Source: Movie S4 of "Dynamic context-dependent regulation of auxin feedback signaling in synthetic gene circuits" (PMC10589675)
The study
The authors rebuild a plant auxin feedback circuit in budding yeast (Saccharomyces cerevisiae) and film populations in microfluidic traps while changing the medium, to test the roles of gene expression (GE), repressor degradation and activator-DNA binding.

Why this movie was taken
It shows the MarR-MP circuit, in which the activator MP carries a bacterial DNA-binding domain inhibited by salicylate. The activator drives a destabilised GFP reporter (deGFP) and its own repressor, sBDL, which auxin targets for degradation through the receptor TIR1. Here MP and TIR1 expression is not varied (-GE) and auxin is pulsed. The caption says "-DNA binding", but the text for the matching figure panel says DNA binding is regulated (+DNA binding), so the salicylate condition is unsure. Left: DIC. Right: constitutive mCherry in red, deGFP in cyan. Printed clock 0 to 3970 min, about 10 min per frame; no scale bar.

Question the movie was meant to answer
How does reporter fluorescence behave over time, and across the cells of the population, under these conditions?

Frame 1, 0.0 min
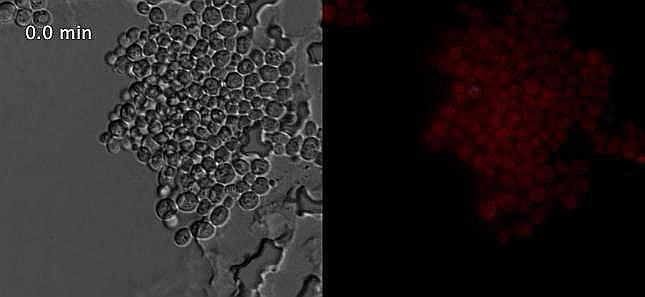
These budding yeast carry a plant auxin switch rebuilt from parts. The activator MP, fused to the bacterial MarR DNA-binding domain, turns on both deGFP and its own repressor, sBDL, closing a negative feedback loop. Auxin acts as a glue between sBDL and TIR1, which in other yeast work joins the cell's own SCF ubiquitin ligase and sends the repressor to the proteasome. Auxin should therefore free MP, while the newly made sBDL pushes back. Salicylate loosens MarR from DNA, a separate way to silence the promoter, though whether it is present here is unclear. Because deGFP is short-lived, its level should follow recent transcription rather than accumulated history. The experiment asks whether auxin pulses alone, with MP and TIR1 expression left unvaried, can drive the reporter, and whether cells respond together.

At the start, the circuit is essentially off: constitutive mCherry shows across the colony, so the cells are expressing protein, but deGFP is barely detectable apart from a faint speck in one cell near the colony's edge. sBDL is probably holding MP inactive, but weak MP binding to DNA would look the same. Small buds among the packed round cells suggest growth, with open trap space left to fill.

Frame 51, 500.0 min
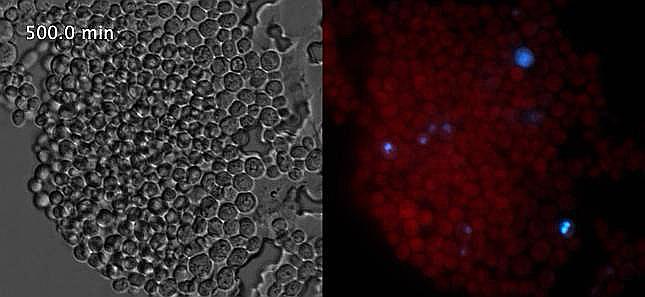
The colony grows vigorously while the circuit stays off in nearly every cell. Budding has pushed the population across much of the open trap, confirming the growth suggested earlier, and mCherry persists throughout, so the lack of deGFP is not a general failure of expression. Reporter signal comes from isolated cells: weak spots appeared by 80 min and had faded by 250 min, then two much brighter sites arose by 420 min and remain, joined now by several fainter spots.

Neighbours share the medium, so auxin alone cannot explain such scattered signal; rare cells may have an unusual MP-to-sBDL balance or a chance promoter burst. Yet one bright cell is filled with signal while others show compact spots, perhaps deGFP held in a compartment, or autofluorescence from sick or dying cells. No population-wide pulse is visible. Either auxin has not yet arrived, or repression or weak MP binding still dominates; the frames cannot separate these.

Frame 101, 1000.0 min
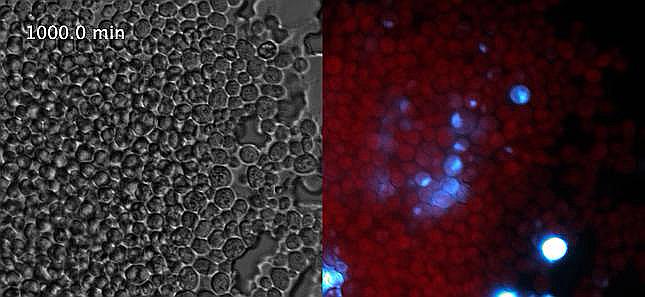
The circuit is switching on in family groups while most of the population stays off. Near the colony margin, a dividing cell lights up from 610 min: by 620-660 min a bright deGFP body in the mother tapers through the bud neck as the bud fills, and by 690-710 mother and daughter each carry their own bright body. They and their neighbours form a bright cluster by 750-830 min before colony flow carries them toward the edge of view. Mother and bud therefore share an active circuit here, most simply by inheriting the same MP-to-sBDL balance. A body that stretches through the neck as the cell divides is probably the nucleus, so deGFP seems nuclear-enriched.

Reporter signal then dips around 900 min and returns at several separated sites between about 940 and 1000 min: a cell on the margin side goes from a spot to filled within an hour while a chain deeper in the colony brightens. An auxin pulse acting on near-threshold cells could do this, but chance bursts could overlap too.

The long-lived cell with compact spots fills and saturates by 800 min and stays so without visibly budding; sustained synthesis or poor turnover could explain it. The earlier bright cell instead fades between 700 and 850 min, so its circuit can shut off again. Growth has meanwhile closed the open space beside the colony.

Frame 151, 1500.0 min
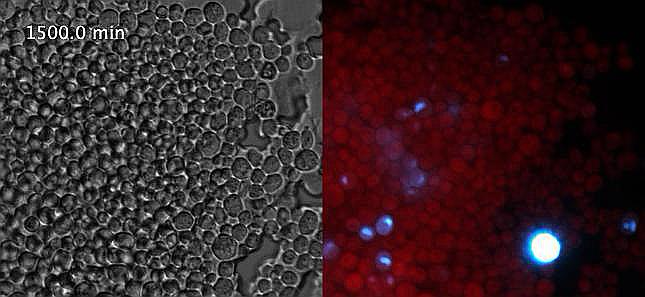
A second group of related cells raises and then lowers its reporter together while the surrounding population stays off. From the patch seen at 1000 min, a chain of about five cells strengthens to a peak near 1250 min. At its top, a large cell feeds a bright deGFP body through the bud neck into a dim bud at 1060-1080 min, and the bud, now with its own body, fills alongside its mother; lower down, a small bud grows and brightens too. These are dividing cells making deGFP, not dying, autofluorescent ones, and shared inheritance of MP and sBDL levels could synchronise them. Colony flow carries the chain toward the edge, but its top cell also fades while still in view, from bright at 1340 min to nearly dark by 1400, as sBDL re-silencing MP would predict. A separate cell on the margin side likewise dims in place after about 1120 min.

The compact spots also follow the nucleus: in one dim cell a single spot stretches from 1310 min and parts into two between mother and bud by 1350-1370, as an anaphase nucleus would, although no nuclear marker confirms it. One saturated, non-budding cell persists unchanged, so faulty turnover or damage remains likely there. By 1500 min only scattered cells are on.

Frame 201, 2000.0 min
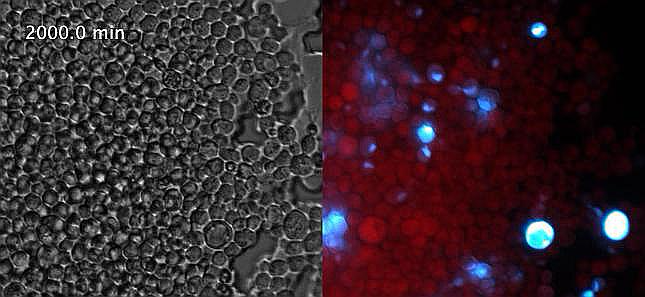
After a lull, the circuit becomes active at many separate sites, the clearest sign so far of a shared rise in the chance of switching on. Reporter signal thins to a few cells by 1650 min, recovers a little around 1770, and from about 1950 min climbs in all parts of the colony at once, the lit area nearly doubling between 1900 and 2000 min, although most cells remain off. An auxin pulse that degrades sBDL could tip only cells whose MP-to-sBDL balance lies near threshold; without the pulse schedule, independent bursts remain possible.

A cell at the margin enlarges as it activates: a compact spot at 1750 min brightens by 1830, the whole cell fills by 1920, and it saturates by 2000. Such spots thus precede strong cell-wide deGFP, as expected if weakly made reporter is first visible in the nucleus. The long-saturated cell finally dims from about 1970 min, a smooth, less bright region spreading inside it, probably an expanding vacuole. Falling synthesis with continuing turnover could explain the loss, as could leakage from a damaged cell.

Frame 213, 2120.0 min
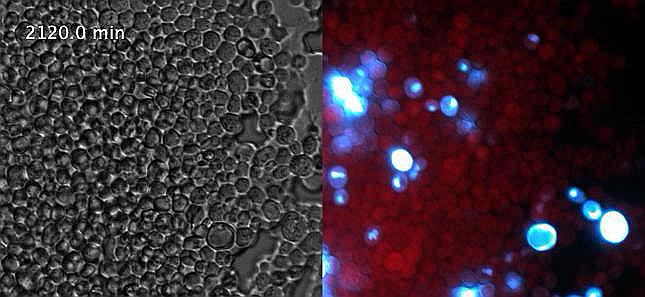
Several separate groups now intensify over the same hour or two, the most coordinated rise so far, cresting near 2100 min when the lit area reaches about 11% of the field, from 4% at 2000. The central cell saturates by 2060 min, neighbouring cells deep in the colony go from a dim haze to saturation by about 2100, and two small cells beside the bright marginal giant brighten in parallel. An auxin pulse clearing sBDL from cells already close to threshold would fit, but most cells stay off, and others dim meanwhile, including one near the upper margin. Opposite trends in one colony point to differing MP-to-sBDL balances or differently timed negative feedback, and the quick fading fits short-lived deGFP.

In several partly lit cells, deGFP occupies a wedge, and in one a bar spanning the cell by 2080. Here cytosol and nucleus are probably squeezed between large, deGFP-excluding vacuoles, rather than the reporter lying in the nucleus alone. The large dimming cell likewise now shows a brighter rim around a weaker interior, perhaps an expanded vacuole.

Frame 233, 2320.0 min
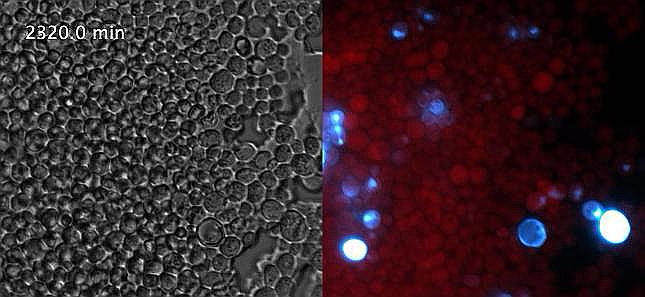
The brief rise is now subsiding: many reporting cells switch off where they sit, while two giant cells stay saturated. One cell deep in the colony loses its deGFP steadily from 2150 min, is down to a residual wedge by 2250, and is nearly dark by 2290. It dims over about two hours without an obvious division, so turnover of deGFP after transcription stops explains the loss better than dilution. Rebuilt sBDL re-silencing MP would produce this decline, as would auxin washout. A cell just above the saturated central one instead brightens between 2190 and 2320 min, so the colony is still not in phase.

The non-fading giants probably have weakened feedback or protein turnover, though camera saturation could hide a partial decline. The big dimming cell by the margin keeps fading. The bright cluster at the opposite edge also weakens while partly leaving view, so its loss is ambiguous.

One correction: the soft haze across several cell outlines may be a single out-of-focus cell's light, so some "groups" I described may be smaller than they looked.

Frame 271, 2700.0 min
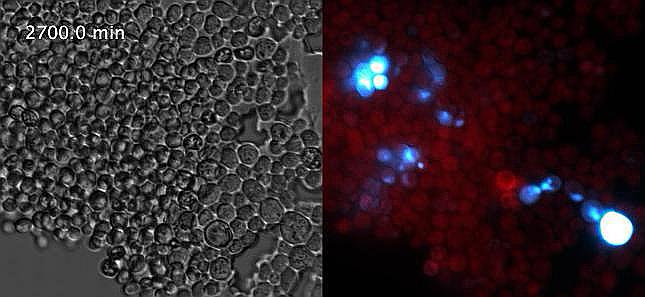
The circuit rises again in a minority of cells and then eases, about 390 min after the previous crest. Two cells near the upper margin brighten from 2320 min to near saturation by 2450-2510, while cells at the opposite edge and a short chain beside the marginal giant brighten over the same hours; the lit area grows from under 5% to about 7% near 2490 min. Separated sites rising together would suit renewed sBDL degradation by auxin, but most cells remain off, so a pulse, if there is one, seems only to tip susceptible cells. The response is again reversible: a small cell near the upper margin is bright at 2390-2420 min, shrinks to a wedge by 2450 and is weak by 2570, whereas the upper pair stays on and forms a tight cluster of about four by 2640-2700.

The large dimming cell is nearly dark by 2450 min yet keeps its outline. Its signal was therefore not fixed autofluorescence, though leakage still competes with shutoff and turnover. The marginal giant never dims.

The deep haze becomes a bright patch by 2570 min, and two round cells appear nearby by 2640, probably the same source coming into focus. A corner sector of the colony then breaks away between 2660 and 2690 min, so that pair's loss, like the other giant's exit, need not mean silencing.

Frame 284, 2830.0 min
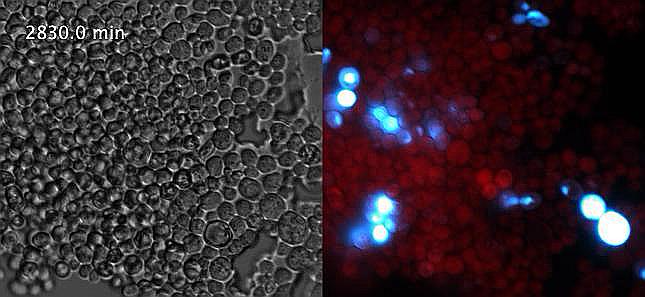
The rise continues: deGFP synthesis now outpaces turnover at several separate sites over the same two hours. The deep pair goes from dim at 2700 min to bright by 2760 and near saturation by 2830, the cell touching the marginal giant fills steadily until it too saturates, and a new group lights up near the upper margin from about 2760 min. Such overlap among distant cells fits auxin clearing sBDL from cells near threshold, but most of the colony still does not respond.

Others move the other way. The short chain between the colony centre and the giant dims by 2760 min, and the large cluster thins to two saturated cells beside a partly filled one, perhaps through local sBDL recovery, although drift and focus also contribute. The strongly mCherry-positive cell next to the chain, now a pair, shows no obvious deGFP, so high constitutive expression does not by itself open the circuit.

Dark outlines cross the diffuse glow in the patch below the large cluster, suggesting lit cells above or beneath unlit ones, so its cell count is uncertain.

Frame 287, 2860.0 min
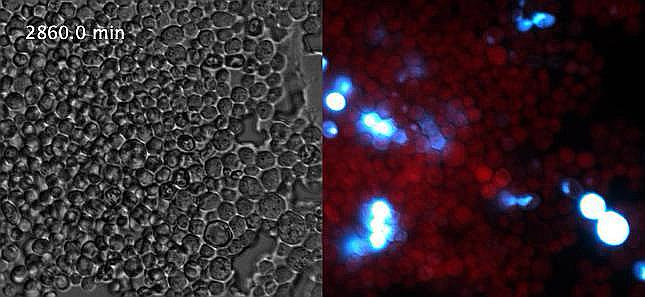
DeGFP synthesis keeps outpacing turnover in the clusters already switched on, with little sign of recruitment elsewhere. Deep in the colony, the small, partly lit cell between the two saturated ones brightens by 2840 min and joins them in an almost continuous saturated chain by 2850-2860. Glare from its neighbours may exaggerate the speed, but its own rise is clear. In the patch below the large cluster, two adjoining cells climb to saturation by 2860 min, so at least these are distinct reporting cells, not just the out-of-focus glow I suspected.

Adjacent cells rising together could share inherited MP and sBDL levels, with auxin clearing the repressor, although kinship is not established. Local conditions are not sufficient: beside the saturated member of the large cluster, the other cell loses its bright interior by 2850 min, consistent with sBDL recovery or a focus change. Most of the colony stays off, so any auxin pulse still reaches expression only in a susceptible minority. Cells also refill the recently vacated trap corner.

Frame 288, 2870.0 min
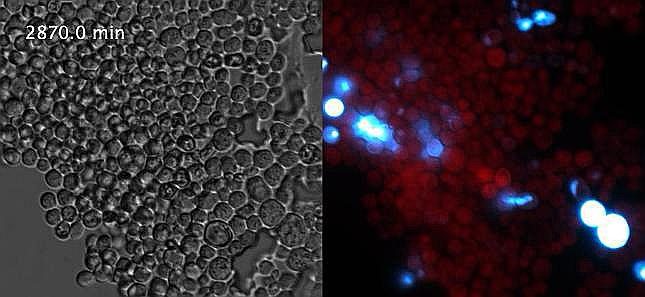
A whole sector of the colony breaks away, taking the saturated deep chain and its neighbouring glow with it, so this is physical loss of reporting cells, not the circuit switching off. Both the cell outlines and mCherry vanish there within one 10 min interval, whereas deGFP took about two hours to fade in the cell followed earlier. Medium flow or crowding pressure probably dislodged the packed cells, and a drop in the population's total deGFP here would falsely resemble sBDL repression.

The cells left behind keep their reporter states: the patch below the large cluster, the giant pair and the separate groups remain lit, with no new wave of activation. One dim cell near the patch looks more sharply defined, and the cell beside the giants now shows deGFP as a crescent; small shifts in position or focus could explain both. A lit cell at the new lower edge may be a displaced survivor. The vacated space gives the remaining, mostly off, cells room to grow.

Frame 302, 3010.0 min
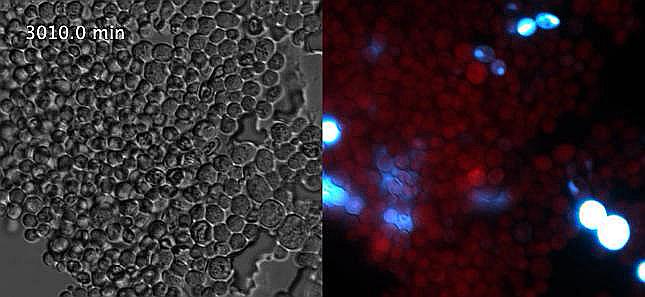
The colony flows into the space opened by the breakaway, and growth pressure, perhaps helped by elastic relaxation, probably drives it. Cells near the new edge shift several cell widths while the giants on the opposite side barely move. This carries the bright patch partly out of view, along with the small spotted cells at the edge, so their lost deGFP is again export rather than silencing.

Activation still reaches new cells. Below the upper-margin pair, one faint cell brightens from about 2920 min and its neighbour follows by 2990; both hold a compact bright region within weaker signal by 3010. Stepwise accumulation suggests repression is easing in both, perhaps as relatives. The chain beside the mCherry-rich cell instead fades from a sharp bar to haze over roughly two hours, a pace matching earlier shutoff and turnover, although its blurring allows a focus change. Such opposite trends still argue against a colony-wide phase.

The dim haze now spreads across a mosaic of dark-edged cells, probably light from reporting cells in another layer.

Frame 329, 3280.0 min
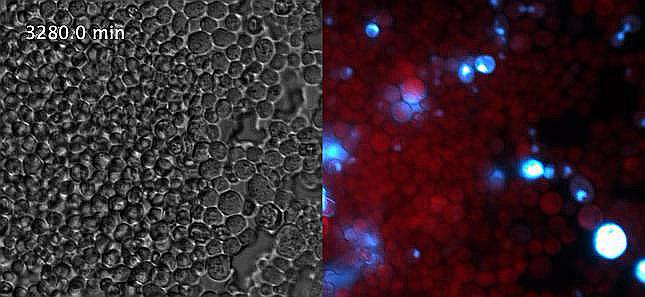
Reporter activity turns over again: new cells switch on as earlier ones fade. Above the giants, one cell goes from partial signal at 3190 min to saturation by 3280, and a pair below the upper margin brightens over the same interval. The older margin pair dims before drifting away, while the two cells that switched on below it have faded since 3060. Their activation was transient, as expected if rebuilt sBDL re-silences MP, although auxin withdrawal or defocus could contribute. Staggered neighbours still argue against synchrony.

One giant dies abruptly. Between 3190 and 3200 min its saturated deGFP collapses as its contents turn coarse and dark, and what remains halves about every 30 min through 3280. Its mCherry settles at a steady level, as bright as in its neighbours, so simple leakage, which should empty both proteins, fits poorly. Acidification of the failing cell is likelier: in other cells GFP is quenched in acidic compartments where mCherry stays visible (PMC6961211). Continued destruction of the short-lived deGFP after synthesis stops could add to it. Its partner stays saturated.

Another breakaway between 3100 and 3140 min removes lit cells, and the colony refills the gap by 3280, so sampling has shifted again.

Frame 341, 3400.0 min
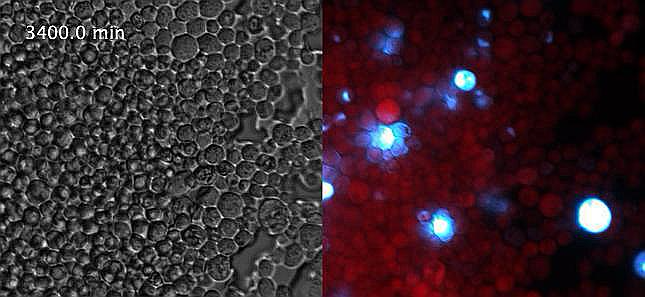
DeGFP keeps rising at two separate sites while reporting cells vanish elsewhere, and the colony's lit area crests near 3340 min at about 8% before easing. Beside the mCherry-rich cell that lies below the upper margin, a patch that has been faint since about 3140 min brightens and saturates by 3380; a dim cell deeper in the colony climbs steadily to near saturation by 3400. Relief of MP from sBDL could explain both. Each glow centres on one spot with petal-like outlines around it, so probably one strong cell lights unlit neighbours from another layer, and part of the gain may come from that cell moving toward focus.

The newly saturated cell above the giants first blurs, then drops to faint haze between 3340 and 3360 min. That is far faster than the roughly two-hour fading seen before. No sector breaks away, and neighbouring cells rearrange without an obvious collapsed cell like the dead giant, so slipping to another layer fits better than lysis or sBDL shutoff. One of the upper-margin pair stays saturated as its partner dims and blurs, again showing neighbours uncoupled.

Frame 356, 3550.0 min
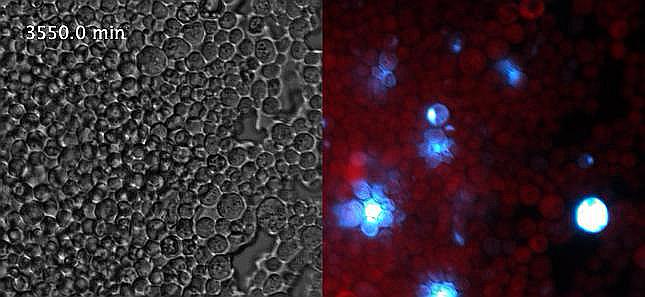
The upper-margin cell that had stayed saturated now shuts down. Its deGFP fades in place over about two hours, leaving a bright wedge beside a large dim interior by 3550 min. The cell stays intact and the pace matches earlier fading, so sBDL re-silencing MP plus ordinary turnover fits better than lysis. The wedge also supports cytosol pressed aside by a large, deGFP-excluding vacuole. Meanwhile, a cell nearer the margin brightens from about 3520 min and a compact spot appears in a small cell above the giant, so activation remains staggered.

In the patch beside the mCherry-rich cell, the saturated centre dims by 3420-3450 min and returns by 3510, while the ring of neighbours rearranges. The mCherry-rich cell blurs too, although its marker is constitutive, so cells are probably sliding between layers, and this patch's brightness cannot be read as MP activity alone. The deep emitter stays saturated while colony flow carries it partly out of view. The giant does not respond.

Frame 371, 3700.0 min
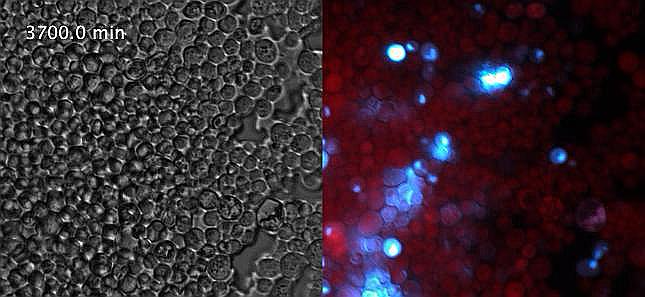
The circuit switches on at several separated sites within about 100 min, one of the broader rises so far, while most cells stay off. Near the upper margin, one cell goes from a faint spot at 3620 min to saturation by 3700 and a near neighbour brightens; a small cell by the mCherry-rich one fills from a compact spot at 3600 to near saturation. Another group appears deep in the colony after 3650, and the pair nearer the margin saturates. Auxin removing sBDL from near-threshold cells would fit, although some glow still comes from out-of-focus neighbours.

The wedge-bearing cell meanwhile finishes fading by about 3600 min, completing its shutoff.

The last giant dies as its partner did. Its deGFP is still saturated at 3640 min and has collapsed by 3650 as the contents turn coarse and distorted; the remainder halves in about half an hour, while mCherry holds steady. Loss of one protein but not the other again suits acidification or rapid deGFP destruction in a dead cell better than leakage, and its long saturation now looks more like a failing cell than weakened sBDL feedback alone.

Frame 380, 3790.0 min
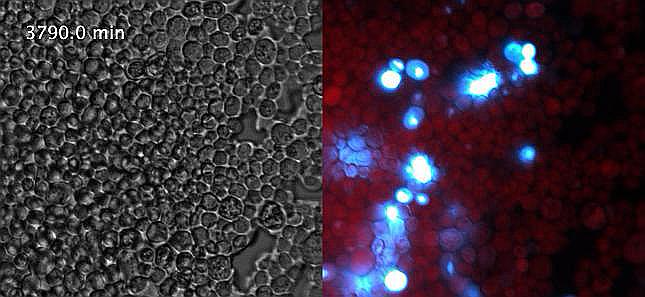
DeGFP now rises at nearly every reporting site at once, with no clear in-place shutoff among the living cells that stay visible; the lit area nearly doubles, from about 7% to 13% of the field, between 3700 and 3790 min. The site by the mCherry-rich cell saturates by about 3750 min, and near the upper margin a faint group gains two saturated cells and a bright third by 3790. Shared sBDL degradation after auxin would explain distant cells rising together. The unlit majority still argues that MP-to-sBDL balance, or MP binding, decides who responds.

Below the saturated upper cell, one cell progresses from a compact spot at 3700 min to whole-cell signal around a bright core by 3780, and the oval cell above keeps a similar rounded core. This again suits either deGFP in the nucleus or cytosol beside a vacuole. The spreading mosaic deep in the colony probably adds out-of-focus light.

The dead giant stays in place. Its last deGFP fades by 3750 min, while its coarse, shrunken body keeps a faint mCherry signal. The lit margin pair beside it, in contrast, moves off as nearby cells shift between 3740 and 3750 min, so it was displaced, not silenced.

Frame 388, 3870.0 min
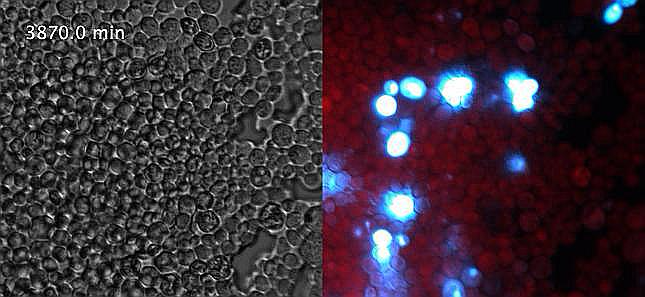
Accumulating deGFP still outpaces turnover at most reporting sites, so the coordinated rise continues, but it deepens in cells already on rather than recruiting the silent majority. Below the saturated upper cell, the cell with the bright core fills steadily from 3790 min and is nearly saturated throughout by 3860; the oval cell above brightens more slowly around its core, and the pair below the central emitter saturates by about 3820. Continued relief of MP from sBDL after auxin would explain this, with the different rates set by each cell's MP-to-sBDL balance. The core cell ends almost evenly lit, so its deGFP is not confined to one compartment.

The isolated cell toward the margin dims sharply only between 3860 and 3870 min, as nearby clusters shift and blur. That is too fast for the two-hour shutoffs seen before, so a layer or focus change is likelier than sBDL re-silencing. Colony flow also carries the lowest saturated cell out and brings lit cells in at the margin, changing which cells are sampled.

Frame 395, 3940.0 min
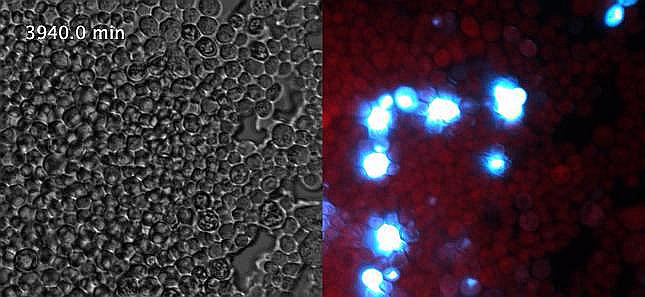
The switched-on cells hold high deGFP rather than shutting down, and almost no new cells join them. In the upper group, the small cell touching the saturated round one fills from partial signal to near saturation by about 3900 min, and a compact bright body emerges from haze beside the saturated cell below by 3920. MP probably remains relieved of sBDL in these cells. Some of the gain may be optical, since the round cell blurs as its small neighbour brightens. The oval cell stops rising and looks dimmer and more ring-like by 3940, perhaps early re-repression or a tilt out of focus.

The isolated cell nearer the margin brightens again within 10-20 min, now ringed by unlit outlines. So quick a recovery supports my view that its sudden dimming was a layer or focus shift, not sBDL re-silencing.

Colony flow carries the deep patch and lower glow out of view, so their loss is export. The unlit majority keeps mCherry, so the response stays confined to a minority.

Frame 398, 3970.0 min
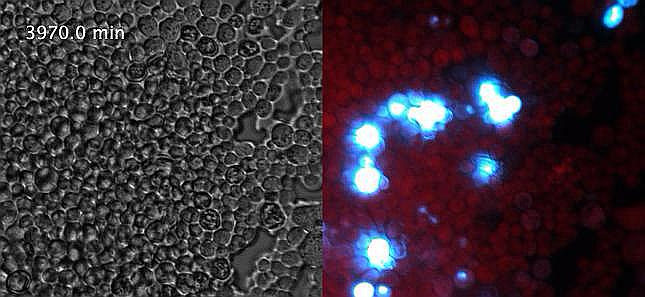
The saturated cells still hold high deGFP as the movie ends, with no clear in-place shutoff. More revealing is a dim cell deep in the colony: its single compact spot gains a faint second one by 3960 min and becomes two spots joined by a thin bridge by 3970. Dividing yeast nuclei stretch into such dumbbells within minutes, and this repeats the dividing bodies seen around 620-700, 1060-1080 and 1310-1370 min, so deGFP is probably nuclear-enriched in weakly expressing cells, although a moving vacuole or aggregate could look similar.

The small cell beside the upper round one vanishes within 20 min, and the isolated cell blurs behind unlit outlines. Both changes are too fast for the usual shutoff, so sliding between layers fits better than sBDL re-silencing.

Over the whole movie, reporting stayed confined to a changing minority, never more than about 15% of the field. That minority waxed and waned repeatedly, with the most widespread rises near 2000-2100 and 3700-3820 min, while the unlit majority showed no pulse of its own. Auxin may relieve sBDL in susceptible cells, but these frames cannot tie the rises to a pulse or separate repression from weak MP binding.

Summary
The yeast circuit uses MarR-MP to drive short-lived deGFP and its own repressor, sBDL. Auxin should remove sBDL through TIR1, and newly made sBDL should then silence MP again. At 0 min the colony expresses mCherry but almost no deGFP. It fills the trap by about 1000 min, with reporting limited to isolated cells and family groups. The lit area then waxes and wanes, cresting near 800, 1000, 1240, 1770, 2100, 2490, 2860, 3340 and 3820 min; the 2100 min crest (about 11% of the field) reaches all parts of the colony, and the largest (about 15%) stays high to 3970. Single cells fade in place within one to two hours or so (1340-1400, 2150-2290 and 3430-3600 min), consistent with shutoff plus deGFP turnover. Breakaways at 2660-2690, 2870 and 3100-3140 min remove reporting cells without silencing them. Two saturated giants die within single 10 min steps (3190-3200 and 3640-3650 min), losing deGFP but keeping mCherry. Most cells never light. Auxin relief of near-threshold cells is plausible; chance bursts and weak MP binding remain alternatives.

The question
The movie answers this partly. Over time, reporter output rises and falls repeatedly; across cells it is strongly heterogeneous, carried by a changing minority while the mCherry-expressing majority stays off. Coordination is weak: different quarters of the field correlate only at about 0.16, barely distinguishable from chance, against 0.33-0.59 in Movies S1-S3 of the same study, where collective waves are visible and the peak lit area reaches 34-57%. Movie S5 is nearly as sparse as this one (peak 15%). If salicylate was used here, weakened MP binding would be one probable reason for that likeness, but display scaling may differ and the conditions remain uncertain. Whether the rises follow auxin cannot be judged, because the frames show no pulse schedule. Cell loss, layering, focus shifts and saturation also distort population totals.

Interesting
First, mothers and buds switch on together (610-710 and 1060-1170 min), with deGFP passing the bud neck. Relatives probably share MP and sBDL levels. Confidence is moderate: two divisions are seen directly, but larger clusters are not traced and glow spreads between cells. Lineage tracking in a single-layer trap, with tagged MP and sBDL, would test this.

Second, compact deGFP bodies divide between mother and bud (620-700, 1060-1080, 1310-1370 and 3960-3970 min), as nuclei do. Confidence in nuclear enrichment is moderate to good, although wedges and evenly bright cells show that deGFP is not confined there. A histone marker plus a vacuole dye would decide.

Third, the dying giants lose deGFP with a half-time of about 30 min while mCherry holds steady. In other cells acid quenches GFP but spares mCherry (PMC6961211), so acidification or selective deGFP destruction fits better than leakage. Confidence is moderate to high for death, low for cause, since saturation hid mCherry beforehand. A pH sensor, viability dye and a circuit-free deGFP control would test this.

